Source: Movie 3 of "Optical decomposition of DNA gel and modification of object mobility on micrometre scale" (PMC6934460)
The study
The authors make gels from synthetic DNA strands, with no cells or organism. Three-armed Y-DNA and linear L-DNA join through short sticky ends. The L-DNA ends carry a dark quencher (BBQ-650) that absorbs light at 550–750 nm and releases the energy as heat. Free Cap-DNA, which can bind the Y-DNA sticky ends, is also present. The authors test how local illumination affects such gels.

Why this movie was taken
It is one of four movies using different light patterns (D, N, A and a bitten apple). This one appears to be the letter A; the text does not say which parts of the pattern are lit. A 660 nm laser shaped by a digital mirror device is projected onto the gel (average 553 W/cm² over the pattern). The greyscale image is fluorescence of DAPI, which binds double-stranded DNA; filters block the 660 nm light. Single panel, 20× objective, 2 frames per second, clock printed from 0 to 150 s. No scale bar in the movie.

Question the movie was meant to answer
Does the DAPI fluorescence of the gel change during patterned illumination, and if so when, where and in which direction?

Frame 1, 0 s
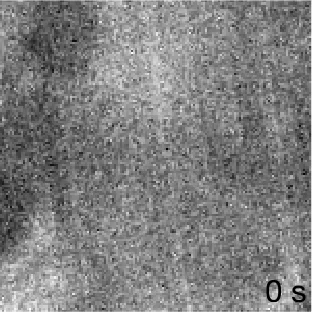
This is a cell-free network of synthetic DNA. Three-armed Y-DNA forms the junctions and linear L-DNA bridges them, held together by base pairing between short sticky ends. Such short duplexes are normally the weakest links, so modest heating should open them before the longer duplex arms of each unit. The quencher on the L-DNA ends puts a light-driven heat source beside those links: it absorbs 660 nm light and releases the energy as heat. Free Cap-DNA probably competes for Y-DNA sticky ends once they open, which would keep the network from simply re-forming.

The experiment asks whether heating confined to a projected pattern changes the gel there. DAPI reports double-stranded DNA, so a local loss could mean melted duplexes, DNA units leaving the area, or weaker DAPI binding and emission in warm gel; the signal alone cannot separate these.

At 0 s the DNA fills the whole field and shows no letter-shaped region. Its DAPI signal is uneven, stronger in the upper middle and lower left and weaker along the left side. Part of this may be differences in gel density or thickness, but two round dim areas on the left have counterparts in similar places in the companion D and N recordings and are probably optical. The frame cannot show whether the laser is already on, so this patchiness is the baseline for judging later change.

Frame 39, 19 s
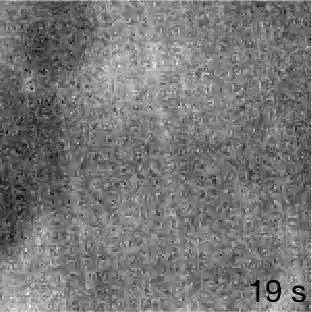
The DNA network is already responding to the light pattern, and the first response is a gain. Within the first 5–10 s DAPI signal starts to rise in a square around a darker A, and by 19 s the square is about 13% above its starting level relative to gel below and to the right, while the A strokes have gained about 6%. Noise hides this in single frames, but averaging a few seconds shows straight-sided limits, an A with two legs and little change outside.

The square outline means the laser must already be on, with the area around the A probably lit and the strokes spared. The strokes' smaller gain would come from heat or material spreading in from both sides.

Leaking 660 nm light, or the direct effect of warmth on DAPI, should appear within about a second, and warmth usually weakens emission, so neither explains a rise over 10–20 s. A slower change in the gel fits better: loosened links may let DAPI reach more duplex, separate DAPI from quenchers, or let warm gel swell into the focal plane. DAPI cannot choose between these.

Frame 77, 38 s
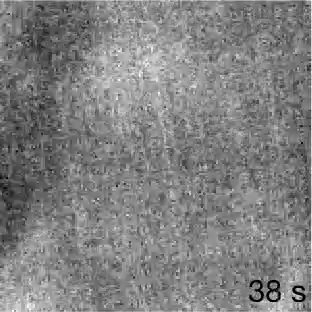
The heated gel reaches its highest DAPI signal and begins to turn back. The square around the A climbs to about 17% above its starting level at 25–30 s, measured against gel below and to the right, and has slipped to about 15% by 38 s. The strokes rise later, to about 10%, and hold that level, so the A is losing its contrast with the lit surroundings.

A gain that peaks and reverses under steady light suggests two opposed processes. Whatever raises DAPI signal, perhaps better dye access or less quenching in loosened gel, is being overtaken by a loss. Sticky ends opening and freed DNA units starting to leave would supply that loss, since transport is slower than heating. This is still a guess, because the signal reports only their sum.

The square keeps its limits while it brightens and fades, so the response stays confined near the light. Field-wide brightness flickers from frame to frame without altering this slow course.

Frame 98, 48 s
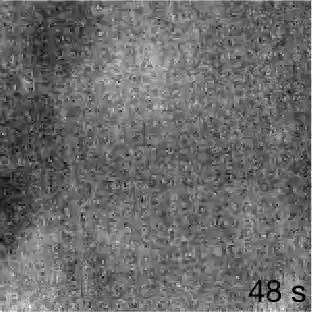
The lit gel is now giving up its early gain. DAPI signal in the square around the A falls from about 15% to 11% above its starting level between 38 and 48 s, while the strokes stay near 9–10%, so the A and its surroundings are close to evening out. The gel between the legs and below the crossbar falls fastest, and the flanks follow.

The centre of a heated area loses heat least easily and should be warmest, so links there may open first and let units spread sooner. Warming reaches a steady state far faster than this, so the slow fall fits loss of duplex or departure of DNA better than a direct thermal effect on DAPI.

The darker look of the whole field at 48 s is separate. Dense and sparse gel shift by nearly the same amount, as a display or detector offset would make them; weaker DAPI excitation would dim dense gel more.

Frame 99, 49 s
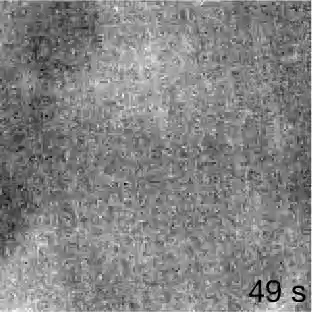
The DNA network does not visibly change in this half second. The whole field becomes brighter, sparse and dense gel by about the same amount, which is a display or detector offset; DNA units could not diffuse back so fast to the same places. Similar jumps have occurred from the first seconds, so neither the 48 s low nor this recovery reports on melting.

The slow response underneath continues: the lit surroundings of the A keep a small DAPI gain, about a tenth above their start, and are losing it. The light is therefore acting on the gel, but single frames cannot show it.

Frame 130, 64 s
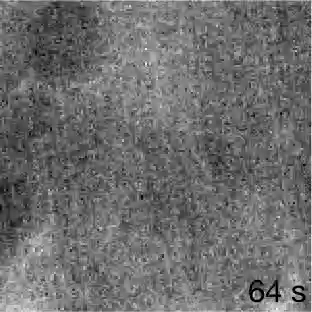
The lit gel passes from gain to net loss. Between 49 and 64 s DAPI signal in the square around the A falls from about 11% above its starting level to just below it, relative to outside gel, while the strokes fall only from about 9% to 3% above. At about 55 s the two are level with their starting contrast; after that the strokes are the stronger part.

The gel between the legs and below the crossbar leads, at about 0.94–0.97 of its start by 64 s, with both flanks still near 1. These are the faint darker patches near the centre at 64 s.

A decline of under 1% per second is far slower than heating. It fits sticky ends that open in the warmed square and DNA units that then diffuse away, with Cap-DNA perhaps blocking relinking, although melting without departure would also lower DAPI. The strokes, warmed only from their sides, lag in this loss as they lagged in the gain. The abrupt field-wide dimming at 64 s is flicker.

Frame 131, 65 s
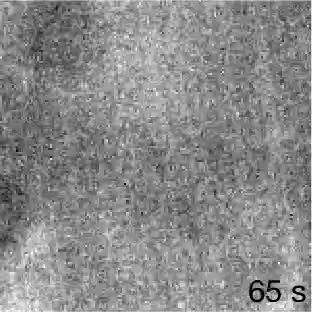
The DNA network changes too little in half a second to follow. DAPI signal returns over nearly the whole field, sparse and dense gel together, as in the earlier frame-to-frame jumps, so this is flicker and no recovery of the gel. DNA units could not travel so far in that time, and cooling would have to follow the lit pattern.

The weaker gel below and right of the centre stays visible after the brightening. It belongs to the lit surroundings of the A, where averaged signal has just fallen below its starting level while the strokes keep a few per cent of gain. The links there are probably opening slowly; nothing shows that they have closed again.

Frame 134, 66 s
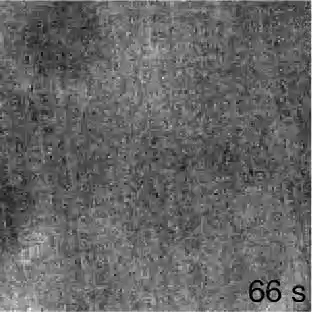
The lit gel keeps losing DAPI signal slowly, and the field-wide fall at 66 s adds nothing to it. That fall takes half a second and lowers dense and sparse gel alike, so neither melting nor DNA transport can account for it; a display or detector offset can.

Beneath the flicker, the surroundings of the A average about 3% below their starting level relative to outside gel, with the area below the crossbar near 5% and that between the legs near 8% below. The strokes remain about 2% above. The pattern is too shallow for one frame to show, but it continues the decline of the previous 20–30 s in the same places. Opening of heated sticky ends followed by outward diffusion fits this gradual course better than a newly started laser would.

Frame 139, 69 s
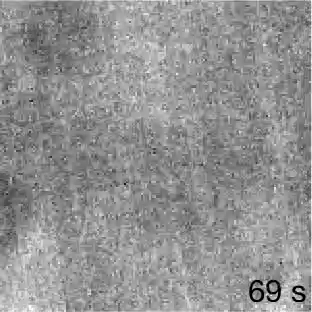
The lit gel continues its gradual loss while the field flickers brighter. The jump at 69 s lifts the whole gel within half a second, too fast for melted units to return, and the weaker patches at and right of the centre stay behind as the rest brightens.

Those patches lie in the square around the A, between the legs, below the crossbar and along the right flank. They are therefore a real local response, although still close to the noise in one frame. Averaged over a few seconds, DAPI signal in the square is now about 3–5% below its start relative to outside gel while the strokes are near 1% above, so the strokes have begun to stand out as the stronger part. If quencher heat is opening sticky ends here, each lost link lets some DNA units leave, and the loss should keep deepening in place.

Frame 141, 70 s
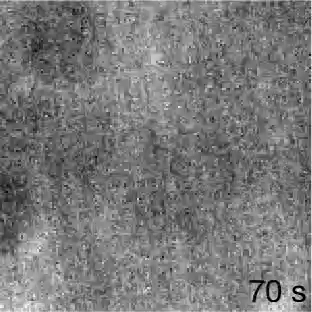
The lit gel keeps its shallow loss, and the second-long fall in field brightness is again flicker: dense and sparse gel dim together, too fast for DNA units to leave.

In averaged signal the area around the A is about 5% below its start relative to outside gel, with the enclosed gel and the gel below the crossbar 8–10% below, while the strokes have only just come down to their starting level. The weak patches at and right of the centre are therefore the most advanced part of a response that follows the light pattern. The central gel leads the flanks by roughly 5 s, as expected if it is hottest, being ringed by other heated gel. Opening of sticky ends remains an inference, because DAPI does not distinguish a melted link from a departed unit.

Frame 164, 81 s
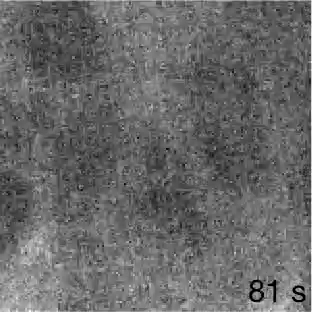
The lit gel now loses DAPI signal deeply enough to be seen through the flicker. Between 70 and 81 s the area around the A falls from about 5% to 14% below its starting level relative to outside gel, while the strokes fall to only about 3% below. The weak areas below the centre, between the legs and along the right flank become distinct; the left flank weakens too, slightly behind. Averaged frames also show the crossbar as a band of stronger signal between two weak areas.

A loss that builds over tens of seconds is slower than the direct effect of warming on DAPI. It fits quencher heating that opens sticky ends, with freed units slowly diffusing away and Cap-DNA perhaps blocking relinking. Gradual melting or loss of DAPI remains possible.

The strokes, bounded on both sides by weakening gel, are now starting to lose signal themselves, through heat that spreads in or units that leave at their edges.

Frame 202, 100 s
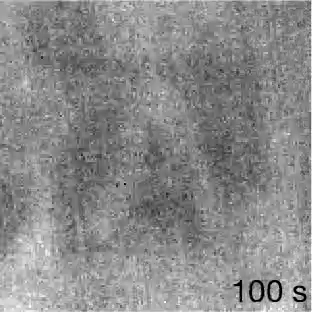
The lit gel now has three clear areas weak in DAPI: a band left of centre, a patch that widens below the centre, and a band to the right. Between 81 and 100 s signal around the A drops from about 14% to 30% below its start relative to outside gel, and the flanks and central gel reach nearly the same depth. The strokes between them lose less, about 13%, and stand out as a rough inverted V with a crossbar that shows in averaged frames.

The A is therefore what is left behind, and the loss draws its surroundings. The slow build-up fits quencher heating that opens sticky ends and lets DNA units diffuse out, with Cap-DNA probably hindering relinking.

Gel left of the square brightens as the square weakens, which could be released DNA gathering there, though display scaling may contribute. Two bright blobs in the gel beside the square have also shifted by 2–4% of the field width since the start, while fixed dust has not moved, so the gel nearby is probably yielding slightly.

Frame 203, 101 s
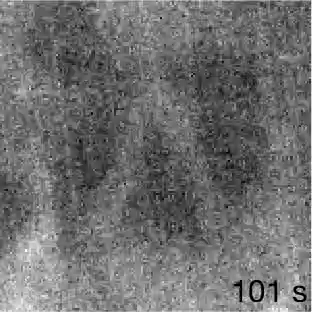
The lit gel keeps its pattern through a field-wide drop of about a fifth in half a second. That is too fast and too wide for DNA units to have diffused out, and sparse and dense gel fall by similar amounts, so it is a display or detector offset. The weak bands left of centre and to the right and the weak patch below the centre stay in place. All three look darker, but so does the surrounding gel, so further local loss is not shown within this step.

The inverted V between them survives, which confirms a real spatial difference in double-stranded DNA or DAPI emission. It has not arisen from DNA gathering in the strokes: averaged over a few seconds the strokes are themselves more than a tenth below their start relative to outside gel, and they simply lose less than the lit gel around them.

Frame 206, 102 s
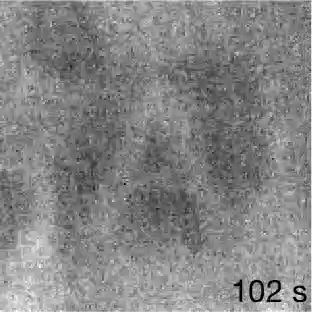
The lit gel keeps its pattern as the field brightens, mostly in the last half second. DNA units could not travel so far so fast, so this is the same flicker as at 101 s.

The bridge of stronger signal between the two legs, above the broad weak patch and below a smaller one, is the crossbar of the A. It is faint in any one frame but has been present in averaged frames since about 65–80 s, so it is a lasting part of the spared letter.

The crossbar is narrow and has heated gel on both sides, so it should warm more and lose DNA units more easily than the thicker legs, which may be why it is the weakest stroke. Its survival still means that opening of the sticky ends falls off steeply over a short distance from the light.

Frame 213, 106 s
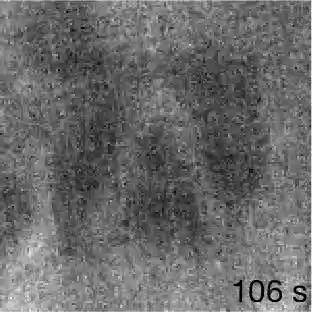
The lit gel holds its pattern through another round of field-wide flicker: DAPI signal falls by 103 s, jumps at 104 s and drops again by 106 s, too fast and broadly for DNA transport. The A-shaped strokes persist, with the small weak patch enclosed between the legs.

The weak gel has an outer limit. Left of the A it ends along a fairly straight, upright border, beyond which the gel keeps more signal, and the right-hand band stops in a similar way. This is the same square that brightened early in the movie, at nearly the same left, right and upper limits, so one projected pattern explains both the early gain and the present loss: a lit square around an unlit A. Quencher heating there would open sticky ends and let DNA units diffuse out, while the cooler strokes stay partly linked. The weak area has barely outgrown its original limits, so melting follows the light closely and spreads little with heat.

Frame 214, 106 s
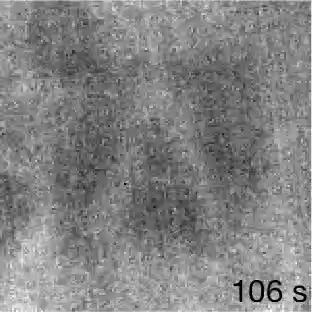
The lit gel keeps the same pattern while DAPI signal rises over nearly the whole gel within about half a second. DNA units cannot spread or relink across so wide an area that fast, so this is the field-wide flicker again. The weak bands on both flanks, the broad weak patch below and the smaller one enclosed between the legs all brighten with the rest but stay weaker than the A-shaped strokes, so the contrast is real and local.

The outer borders look softer in this brighter frame, but their position is unchanged in averaged frames, so the lit square has not spread. The weak gel at the upper left lies beyond the square and was dim from the start, and does not belong to the response.

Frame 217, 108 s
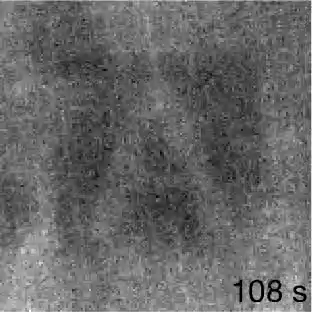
The lit gel keeps its local pattern while the whole field dims, slightly by 107 s and then abruptly at 108 s. That last fall is the usual flicker, too fast and broad for DNA units to have left.

Averaged over a few seconds, the gel around the A is about a third below its start relative to outside gel and the strokes about 16% below. The weak gel has a nearly straight upper limit and upright sides, and the left limit cuts along the dense lower-left gel.

A square loss around an A that keeps more DNA fits lit surroundings and unlit strokes. Quencher heating would open sticky ends there and let units diffuse out, while cooler strokes stay partly linked. Heat spreads smoothly, but gel melting over a narrow temperature range could still leave fairly defined edges. Weak gel farther left and at the upper left lies outside this square and was there from the start.

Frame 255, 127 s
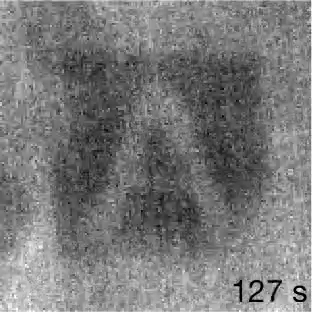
The lit gel around the A goes on losing DAPI signal, and the contrast has deepened since 108 s. By 127 s the flanks, the gel enclosed between the legs and the gel below are about 44% below their start relative to outside gel, against 34% at 108 s, while the strokes have fallen from about 17% to 23% below. The crossbar persists in averaged frames as a band clearly stronger than the gel on either side.

The strokes also lose signal, though less, so they are being worn down and do not gather DNA. They are narrow and flanked by melted gel, so units can leave across their edges and heat can reach them; light from gel outside the focal plane may add some apparent loss.

Direct thermal dimming of DAPI should level off within seconds unless the gel keeps warming. Deepening over tens of seconds better fits sticky ends opening and freed units diffusing out, with Cap-DNA perhaps blocking relinking. The square's limits stay in place, so melting seems confined near the light, although the lower limit remains soft.

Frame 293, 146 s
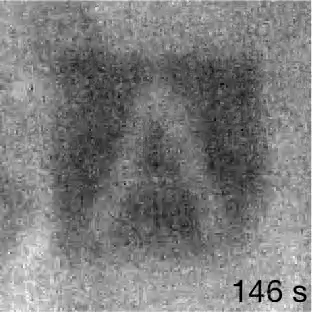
The lit gel keeps its losses confined to the square around the A, and the weak gel there has become more even: flanks, enclosed gel and gel below the crossbar all lie about half below their start relative to outside gel at 146 s, against about 44% at 127 s. The strokes have slipped from about 23% to 28% below. The A persists through the usual flicker, with its crossbar below the enclosed weak gel.

Loss now runs at roughly half its fastest rate of 50–80 s, and the difference between strokes and surroundings hardly grows after about 135 s. If quencher heating has opened most of the sticky ends that can open, further loss would depend on how fast freed units diffuse away; DAPI signal from gel above or below the focal plane could also set a floor. Both areas still decline, so the gel has not clearly reached a steady state. The lit area is inferred from the shape, and melting is not separated from DNA departure.

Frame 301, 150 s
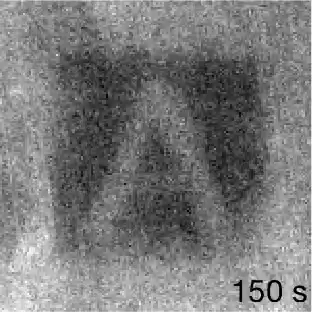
The movie ends with the lit gel deeply weakened and an A of stronger DAPI signal left inside it. Since 146 s any further loss is small and within the flicker. Gel around the A stands at about half its starting level relative to outside gel, and the strokes at about 0.72. The outside gel used for comparison has itself brightened by about 10–20%, so the loss without that reference is nearer 40% around the A.

The whole course has two phases. DAPI signal in the lit square rises from the first 5–10 s to about 17% above its start at 25–30 s, then falls, matching the strokes at about 55 s and passing below its start at about 60–65 s. Sticky ends opened by quencher heating, with DNA units then diffusing out, remain the best explanation of the fall. The earlier gain is unexplained; loosened links may have let DAPI bind more or escape quenching.

Gel just left of the square has brightened, as released DNA would make it, and blobs beside the square have shifted by about 4–5% of the field width. No recovery phase is shown, so lost DNA cannot be told from reversible melting.

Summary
This cell-free network consists of Y-DNA and L-DNA joined by short sticky ends. Quenchers on the L-DNA ends turn 660 nm light into heat, which should open these links first. Cap-DNA may then hinder relinking.

The lit gel responds in two phases. From the first 5–10 s DAPI signal rises in a square around an A, peaking at 25–30 s about 17% above its start relative to gel outside, with the strokes gaining only about 10%. It then falls. Contrast with the strokes returns to its starting value at about 55 s and reverses, and the square passes below its start at about 60–65 s. By 150 s the square is near half its starting level and the strokes near 0.72. The square keeps almost the same limits throughout. Frame-to-frame swings of the whole field move dense and sparse gel equally and are probably technical.

The shape implies lit surroundings and an unlit A. Sticky-end melting followed by outward diffusion of DNA units is the best explanation for the loss. The early gain is not explained by the movie. Neither the lit area nor melting was shown directly, and DAPI can also weaken in warm gel.

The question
Yes, and the direction changes with time. DAPI fluorescence first rises in the square around the A (from 5–10 s, peak 25–30 s), then falls there. The loss is a net one from about 60–65 s, is plain in single frames from about 80 s, and is still slowly deepening at 150 s, though at a lower rate. It covers both flanks, the gel between the legs and the gel below the crossbar; the strokes change in the same directions but less.

The movie answers where, when and in which direction well if a few seconds are averaged: compare 0–2 s with 22–35 s and with 135–150 s. Laser onset is unmarked, but the early square means it is on within the first 5–10 s. Relative losses are slightly exaggerated because outside gel brightens; the loss in the square without that reference is about 40%. Without a recovery phase or light map the movie cannot establish the cause.

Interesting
1. Lit gel brightens for about 25 s before it dims, and the companion D and N movies do the same, D more strongly (pattern certain, cause open). The rise is too slow for light leakage or a direct thermal effect. Loosened links might let in more DAPI, part DAPI from quenchers, or let gel swell into focus. Labelled Y- and L-DNA without DAPI, quencher-free L-DNA, and focal stacks would separate these.

2. Gel between the legs and below the crossbar passes below its start about 5 s before the flanks, which follow nearly together (moderate confidence). Heat trapped in the centre may open links there first. A temperature map, and the pattern rotated over fresh gel, would test this.

3. Gel beside the square brightens while the gel above does not, and two blobs beside it shift by about 4–5% of the field width while fixed dust stays put (movement fairly certain, accumulation of released DNA tentative). Labelled DNA and tracer beads would tell whether DNA diffuses out or is pushed out by swelling or flow.

4. Narrow strokes survive between melted areas but lose about a quarter of their signal. A sharp melting threshold with slow escape of DNA could do this. Varying stroke width and power, with and without Cap-DNA, and following recovery after the laser stops would test it.

